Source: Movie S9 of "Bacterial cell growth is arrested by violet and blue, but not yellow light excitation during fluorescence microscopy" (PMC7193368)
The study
The authors expose Bacillus subtilis, Escherichia coli and Caulobacter crescentus to the violet, blue or green light used for fluorescence imaging, and follow the cells by transmitted-light microscopy.

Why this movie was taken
It is one of three violet-light (405 nm) movies of B. subtilis with different doses. Exponentially growing cells (exact strain not stated; no fluorescent marker described) lie on an agarose pad with growth medium. After 60 min of incubation, bright field images were taken every 5 min for 30 min; then cells received 15 s of continuous laser light at 0.1% power (2.3 µW at the image plane, about 2 W/cm²), followed by more bright field imaging. Single bright field panel; the grey or blackish frames mark the laser exposure and are not cell images. The printed clock starts at 0 min; later its left edge may be cut off, so a hundreds digit could be missing. Scale bar 10 µm; playback 6 frames/s.

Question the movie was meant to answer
How does cell length change before and after this violet light exposure, if at all?

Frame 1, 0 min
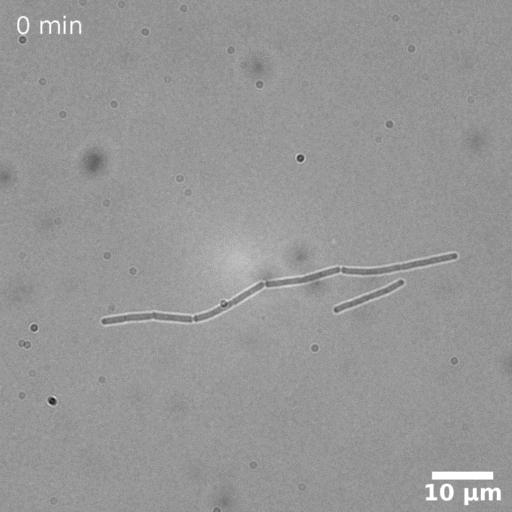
Exponentially growing *Bacillus subtilis* remains joined in a chain here because its cells finish septa faster than they cut the shared wall. Four rod units, about 12 to 19 µm long, lie end to end over nearly 60 µm, with a separate rod of about 12 µm beside them. Pale gaps and notches mark three junctions where the new poles are well advanced. The first unit also kinks midway, where a less mature division site probably lies; bright field hardly resolves finished septa, so each unit may hold several cells.

From other work, these rods lengthen at near-constant width: MreB-associated synthases and class A penicillin-binding proteins insert peptidoglycan along the side wall, autolysins open the old mesh, and turgor stretches it. FtsZ directs septum formation, and hydrolases such as LytF later separate the daughters. Length therefore reports wall growth, which depends on metabolism and precursor supply.

The experiment asks whether 15 s of 405 nm light slows this elongation. Violet light can excite endogenous flavins and porphyrins, producing reactive oxygen species that could harm respiration, membranes or DNA. This is the unexposed baseline: the cells are evenly dense with smooth, intact outlines and no sign of lysis, but a single frame cannot show their growth rate.

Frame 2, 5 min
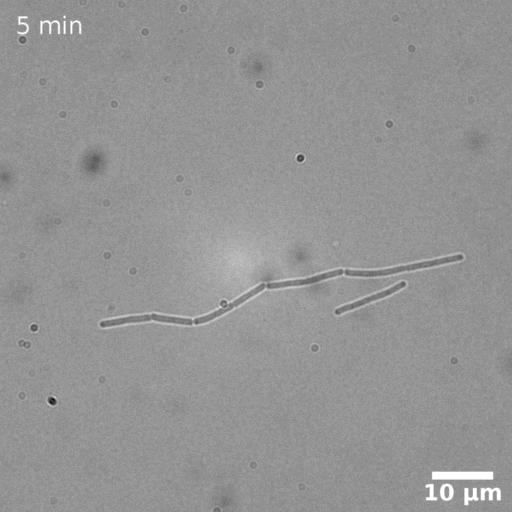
The unexposed rods are elongating while still linked, so wall synthesis is active before any violet light. The chain lengthens from about 60 to 61 µm, roughly 2 to 3% in 5 min, and its free ends move apart. Because the cells also shift slightly together, their length is the safer measure of growth. All four chained units seem to gain a little at unchanged width, which fits insertion along the side walls. Growth spread along the chain adds up, pushing the outer cells farthest. The separate rod gains only about 0.2 µm, near the measurement limit, so one interval gives only a rough rate.

The three mature junctions remain joined, and no daughters separate. Midway along the second unit, a faint mark now shows more clearly as the cell moves off a stationary particle. It may be a septum forming, but could also have been masked earlier.

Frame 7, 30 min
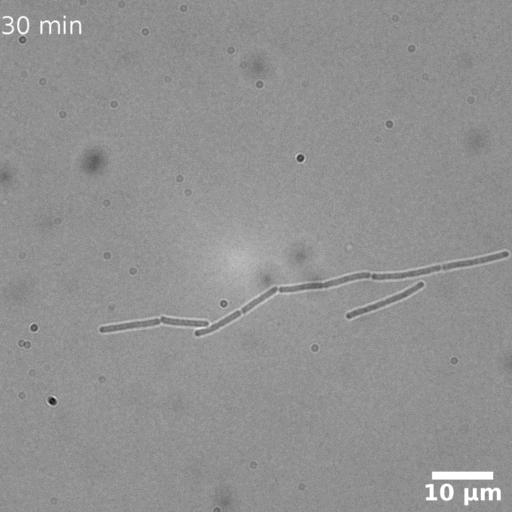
Unexposed *Bacillus subtilis* elongates ever faster while divisions mature, and one pair of chained units now comes apart. Summed unit length rises from about 61 to 71 µm in 25 min, roughly 17%, at unchanged width, but not at a steady rate: the gain per 5 min climbs from about 2% to about 4%. The equivalent doubling time falls from some two and a half hours to about one and a half. The lone rod, going from about 12.5 to 13.7 µm, also speeds up. Cells that differ in their stage of division accelerate together, so the pad probably affects all of them; they may still be adjusting to its medium, oxygen or temperature.

Between 15 and 20 min the junction between the first two units gives way, and by 30 min their poles overlap by about 2 µm. Septal hydrolases have probably cut the shared wall, letting compression from growth against pad friction slide the cells past each other. End-to-end span would now underestimate growth.

Pale gaps open midway along the second and fourth units, supporting the suspected septum in the second. A fainter mark deepens midway along the third. No light pulse has appeared, so this is the pre-exposure baseline, and it is a rising one.

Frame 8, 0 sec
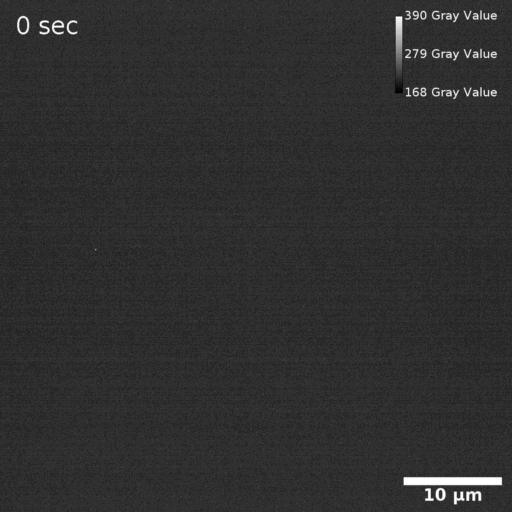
The *Bacillus subtilis* cells now reach the exposure step while still growing and dividing, but this frame cannot show how they respond. It is a separate laser record at 0 s, and the lack of visible rods reflects the missing bright field light rather than lysis. No cell-shaped signal rises above the dim background, so any autofluorescence is undetectable here; the frame cannot show whether the beam has already reached the cells.

The dose itself is uncertain. The full 15 s at the stated 2 W/cm² would deliver roughly 30 J/cm², but 2.3 µW spread over a beam tens of micrometres wide, as seen in the authors' stronger-pulse movie, would give nearer 0.2 W/cm² and 3 J/cm², and cells away from the beam centre would receive less.

Flavins and porphyrins absorb violet light and can generate reactive oxygen species within far less than a second, so damage, if it occurs, could start during the pulse. Wall growth is much slower: at the latest unexposed rate, about 0.8% per minute, the whole chain would gain only about 0.1 µm in 15 s. Any effect on elongation must therefore be judged over the following minutes, against the rising 30 min baseline.

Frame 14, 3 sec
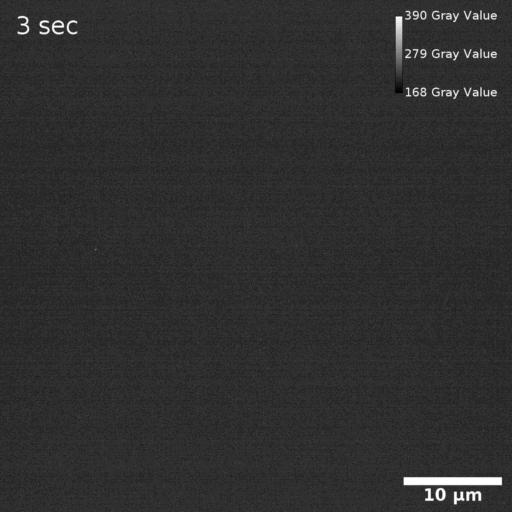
The *Bacillus subtilis* cells show no detectable response over these 3 s, and none could be seen in this record. No cell-shaped signal rises above the background, so any flavin or porphyrin autofluorescence stays below detection. The single bright point stays fixed and lies at the same spot in the authors' movie of a different field, so it is a camera defect rather than a fluorescent focus in a cell.

The background neither brightens nor fades, so nothing marks a beam switching on or off within these 3 s. If the beam has been on since 0 s, the cells have received a fifth of the planned dose. Excited pigments could then already be passing energy or electrons to oxygen, with catalase and superoxide dismutase removing some of the products, but that is inference. Even at the unexposed rate, the whole chain would lengthen by only about 0.03 µm, so neither continued growth nor arrest can be read here.

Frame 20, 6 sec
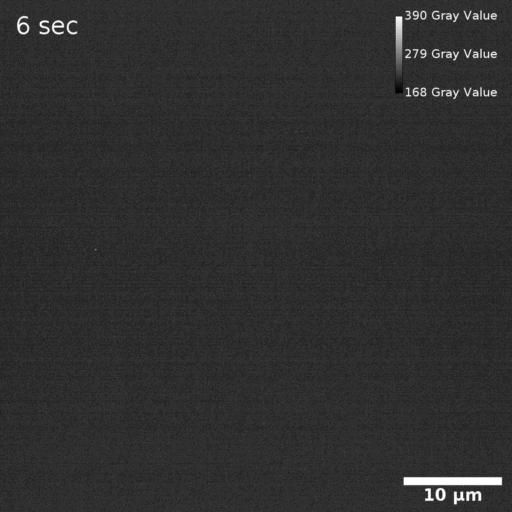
The *Bacillus subtilis* cells again give no readable response between 3 and 6 s: no rod-shaped signal emerges from the background, which neither brightens nor fades beyond noise. In the authors' movie with about thirty times more power, the glow within the beam visibly fades during the 15 s and cells can be made out against it. Here the light is too weak for either to show, so bleaching of flavins or build-up of fluorescent photoproducts is not detectable. This says little about damage, because most excited pigment molecules that pass energy or electrons to oxygen emit no light while doing so.

If the beam has been on since 0 s, the cells have now been exposed to two-fifths of the planned dose. Any oxidative injury would probably be accumulating with dose, against repair and scavenging that cannot be seen here. Wall growth over these 3 s remains too small to measure even with the rods visible, so the test of elongation still waits for the bright field images after exposure.

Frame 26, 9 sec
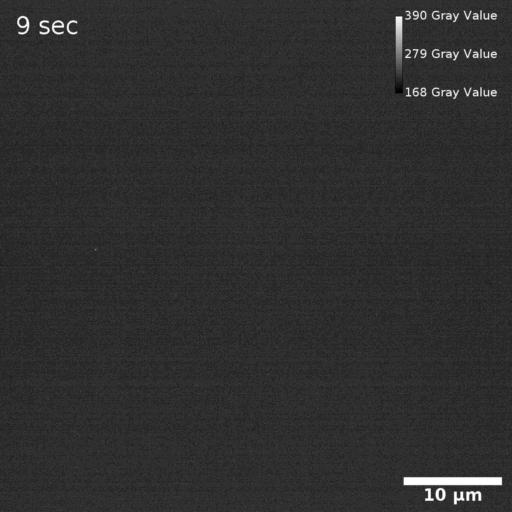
The *Bacillus subtilis* cells give no detectable response between 6 and 9 s: no rod-shaped signal emerges, and the background varies only by noise. Emission from any excited flavins or porphyrins therefore stays below detection, which neither shows nor excludes damage.

If the beam has been on since 0 s, three-fifths of the planned dose has now been delivered. Only defences already in the cells, such as existing catalase and superoxide dismutase, could act this quickly. In other work, *B. subtilis* also senses light through the flavin-binding protein YtvA, which belongs to the stressosome that feeds into the SigB stress response (PMC7522486), and senses peroxide through PerR, which controls catalase production. Both work through new transcription, so their protein products would take minutes to build up. If these cells use them, the benefit would probably come after the pulse, when elongation can be measured again.

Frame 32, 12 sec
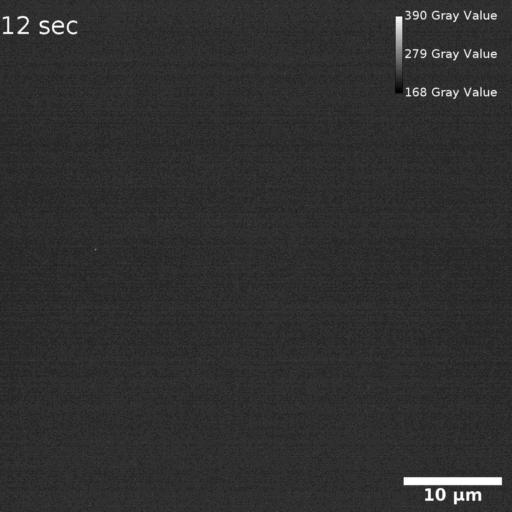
The *Bacillus subtilis* cells still give no readable response between 9 and 12 s: no rod-shaped signal rises above a background that changes only by noise. If the beam has been on since 0 s, four-fifths of the planned dose has now been delivered.

What matters now is which target, if any, is being hit, because each would affect later growth differently. Damage to respiration or the membrane would probably cut energy and wall precursor supply, slowing elongation within minutes. DNA damage could leave elongation running at first: in other work, the *B. subtilis* SOS response makes YneA, which delays division while cells continue to lengthen (PMC6051672). In other species, however, 410 nm light degraded DNA only at 183 J/cm² or more (PMC10101057), far above any estimate of the dose here, so gross DNA breakage is unlikely. Length alone could still miss milder injury, so septum maturation and cell separation also deserve attention after the pulse. None of these outcomes can be judged yet.

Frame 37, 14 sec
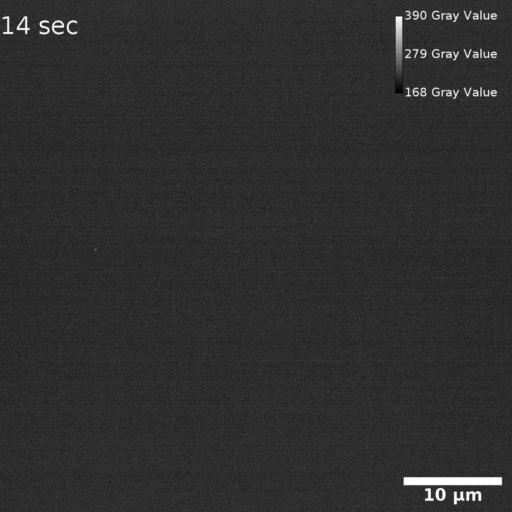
The *Bacillus subtilis* cells again show no readable response between 12 and 14 s: no rod-shaped signal rises above a background that varies only by noise. This laser record therefore gives no sign of detectable autofluorescence or bleaching so far, and it cannot show whether the cells are harmed.

If the beam has been on since 0 s, nearly all the planned dose has been delivered. When the light stops, new excitation of flavins and porphyrins should stop almost at once, and singlet oxygen would vanish within microseconds. Hydrogen peroxide could last until catalase clears it, while oxidised lipids, proteins or DNA would need repair or replacement. Any slowing that outlasts the pulse would thus probably reflect this lasting damage or a stress response. Unaffected cells should keep gaining at least about 4% in length per 5 min, the rate they had reached just before exposure.

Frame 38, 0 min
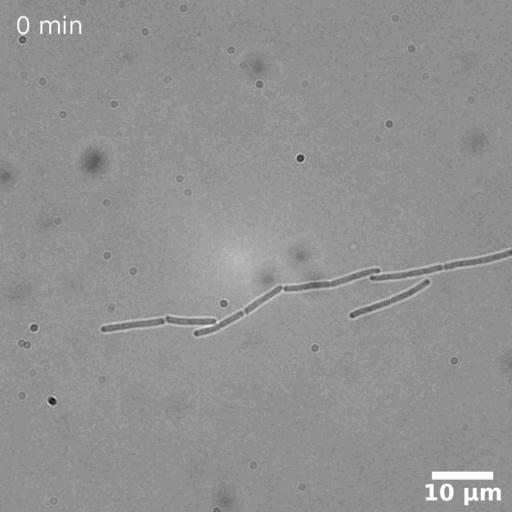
The *Bacillus subtilis* cells come through the pulse with intact outlines, even density and unchanged width, so the light has caused no visible immediate lysis or collapse of turgor. This is the post-exposure starting point, and damage to metabolism or DNA could still be present unseen.

The units still wholly in view, together with the lone rod at about 14.3 µm, are roughly 4 to 6% longer than at 30 min. That is what some 5 to 8 min of growth at the latest unexposed rate would give. The restarted clock hides how long really separates these images, so the gain may predate the pulse, gives no rate, and cannot rule out a brief pause.

Division and separation have also progressed. The kink midway along the first unit now shows a clear pale gap, so its septum has matured. The first pair's overlap has widened to roughly 3 µm, and the third and fourth units now overlap by about 1.5 µm, probably because hydrolases cut that junction too. The midway gaps in the second and fourth units remain clear. Because the outermost cell now meets the field edge, fully visible cells will be the fairer measure of later elongation.

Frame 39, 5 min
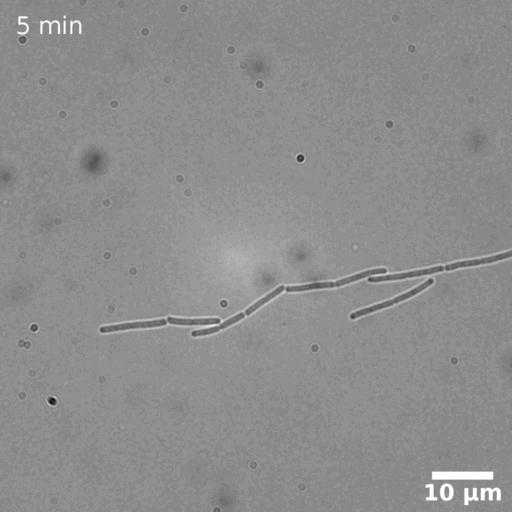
The *Bacillus subtilis* cells keep elongating in the first 5 min after the pulse, so the violet light has not stopped wall synthesis. The fully visible rods together lengthen from roughly 77 to 81 µm, nearly 5%, at unchanged width. The lone rod goes from about 14.3 to 14.9 µm. Just before exposure the chain was gaining about 4% per 5 min and speeding up, so this fits a continuation of that rise; one interval cannot separate it from a small effect of the light.

Both slipped junctions slide further, the first overlap reaching about 4 µm and the second nearly 3 µm, as growing cells push past each other.

Division also advances: notches sharpen midway along the lone rod, at the joint in the third unit and at the bend in the first half of the second. These septa probably began before the pulse, so they do not exclude a later SOS division delay. Respiration and precursor supply evidently remain sufficient so far, though slower injury could still emerge.

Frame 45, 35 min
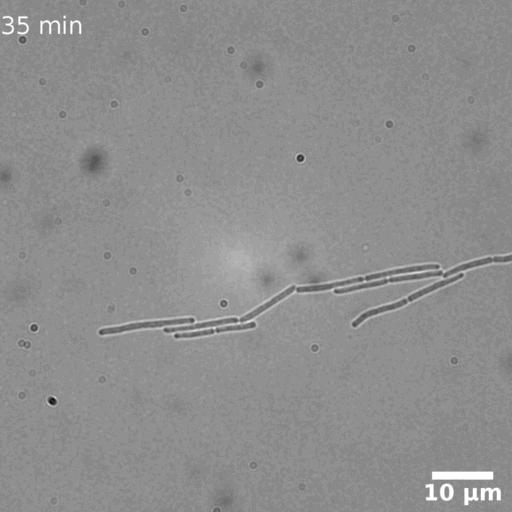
The *Bacillus subtilis* cells keep elongating for 35 min after the pulse, and keep accelerating, so this violet dose has not detectably slowed wall growth. Fully visible rods together lengthen from about 81 to 113 µm, roughly 40% in 30 min, with no swelling or thinning of the isolated rods. The gain per 5 min climbs from about 5% to nearly 7%, an average doubling time of about an hour. The light need not have stimulated growth: the speeding-up was already under way in the unexposed half hour, so cells were probably still adjusting to the pad, and there is no unexposed control here.

Cell separation continues too. By 20 min the short pair made by the second unit's first half breaks from its former partner, and it then slides past. The two cells of the first unit part by 25 min, and the outer one overlaps its sister by about 4 to 5 µm; the halves of other units now lie beside their neighbours. The lone rod bends as its far pole pushes along the chain, probably because growth meets resistance.

New gaps midway along the fourth unit's first half, and in the outermost cell, show septa maturing after exposure, and those in the lone rod, the short pair and the third unit open clearly. They may have started earlier, but they weaken the case for an SOS division block. No cell lyses.

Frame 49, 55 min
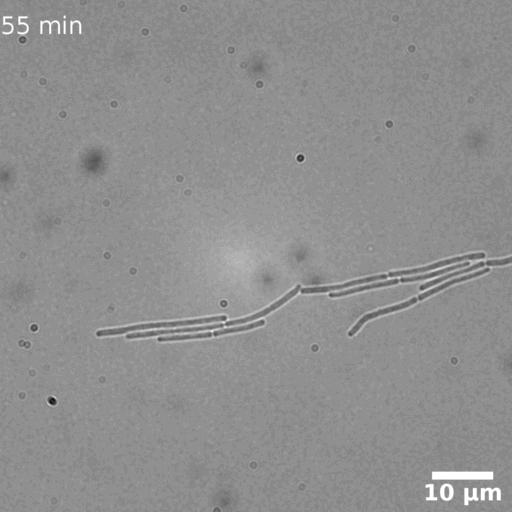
The *Bacillus subtilis* cells still elongate exponentially nearly an hour after the pulse, with no sign of delayed injury to wall growth. Fully visible rods together lengthen from about 113 to 149 µm, roughly 31% in 20 min, gaining about 7% in every 5 min. That implies doubling in about 50 min, faster than at any time before, so respiration and precursor supply evidently hold up. All the fully visible lineages grow at similar rates, including those nearest the middle of the field, where the beam was probably strongest. In the authors' movie with five times longer exposure at the same power, a measured rod grew for about 20 min and then stopped, so injury of that kind should have shown by now. Acclimation to the pad, which began before the pulse, remains the likeliest reason for the faster growth.

The joint between the fourth unit and the outermost cell gives way by 40 min, probably through septal hydrolases, and these cells now overlap by about 8 µm. The first rod slides along its neighbour to about 16 µm of overlap. The once-straight linking cell bends, probably compressed between its growing neighbours.

No clear new gap opens, and the first rod reaches about 21 µm undivided in outline. A mild division delay therefore remains possible, but bright field may miss finished septa.

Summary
*Bacillus subtilis* lengthens at constant width by inserting peptidoglycan into its side wall. From other work, FtsZ directs septum formation and hydrolases, chiefly LytF, CwlS and LytE, later separate the daughters (PMC10653849). Before exposure, a four-unit chain grew from about 60 to 71 µm in 30 min, and its gain per 5 min rose from about 2% to 4%. Its first junction gave way between 15 and 20 min.

The cells gave no detectable signal in the 0 to 14 s laser record. When bright field returned, they were intact and a second junction had slipped. Fully visible rods then grew from about 77 to 81 µm in 5 min, to 113 µm by 35 min and 149 µm by 55 min, the gain rising to about 7% per 5 min, a doubling time of about 50 min. The lone rod makes a cleaner lineage: about 12.3 to 13.7 µm before the pulse, 14.3 µm just after it, then about 25.6 µm as two linked cells at 55 min. New septa became visible, released sisters slid alongside each other, and some linked cells bent. No lysis appeared.

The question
Length increased before and after the pulse, with no arrest or slowing visible through 55 min; elongation was faster afterwards. That acceleration began before the light, so it should not be credited to it. The pre-exposure 0 to 30 min frames and the post-exposure 0 to 55 min frames show this. The laser frames cannot show growth.

The authors' other violet movies show that stronger doses can stop growth. After 75 s at the same power, one measured rod grew about 17% in 20 min and then stopped. After 15 s at about thirty times the power, the end of the chain almost stopped advancing within 5 min. So the lack of arrest here looks like a dose below the harmful level, although those cells are on different fields.

The answer is clear for these cells but partial for the effect of light. This movie has no unexposed control, the interval around the pulse is unknown, and one cell leaves the field. The dose is also uncertain: the stronger movie's 70 µW at about 7 W/cm² implies a beam of about 1000 µm², and in the same beam 2.3 µW would give about 0.2 rather than 2 W/cm², or some 3 rather than 30 J/cm², with less away from its centre. A slight inhibition masked by acclimation remains possible.

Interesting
1. Growth sped up about threefold during the movie, starting before the pulse and continuing after it. I am fairly sure of this; acclimation to the pad or recovery from handling seems likelier than light stimulation, but the cause is not shown. Unexposed and sham-exposed fields on the same pad, tracked per cell, would separate these.

2. One rod reached about 21 µm without a visible septum, while shorter neighbours showed gaps. It may be a chain with unresolved septa, normal variation or a mild SOS division delay. I am unsure which. A membrane dye added afterwards, FtsZ imaging and a *yneA* mutant or SOS reporter could tell, with unexposed controls.

3. Separated sisters overlapped and packed in parallel, while still-linked cells bent. I am confident of the movement; compression from growth against pad friction, released by septal cutting, is probable. Varying agarose stiffness and comparing *lytF* mutants, which should stay chained longer, would test whether hydrolysis timing shapes the microcolony.

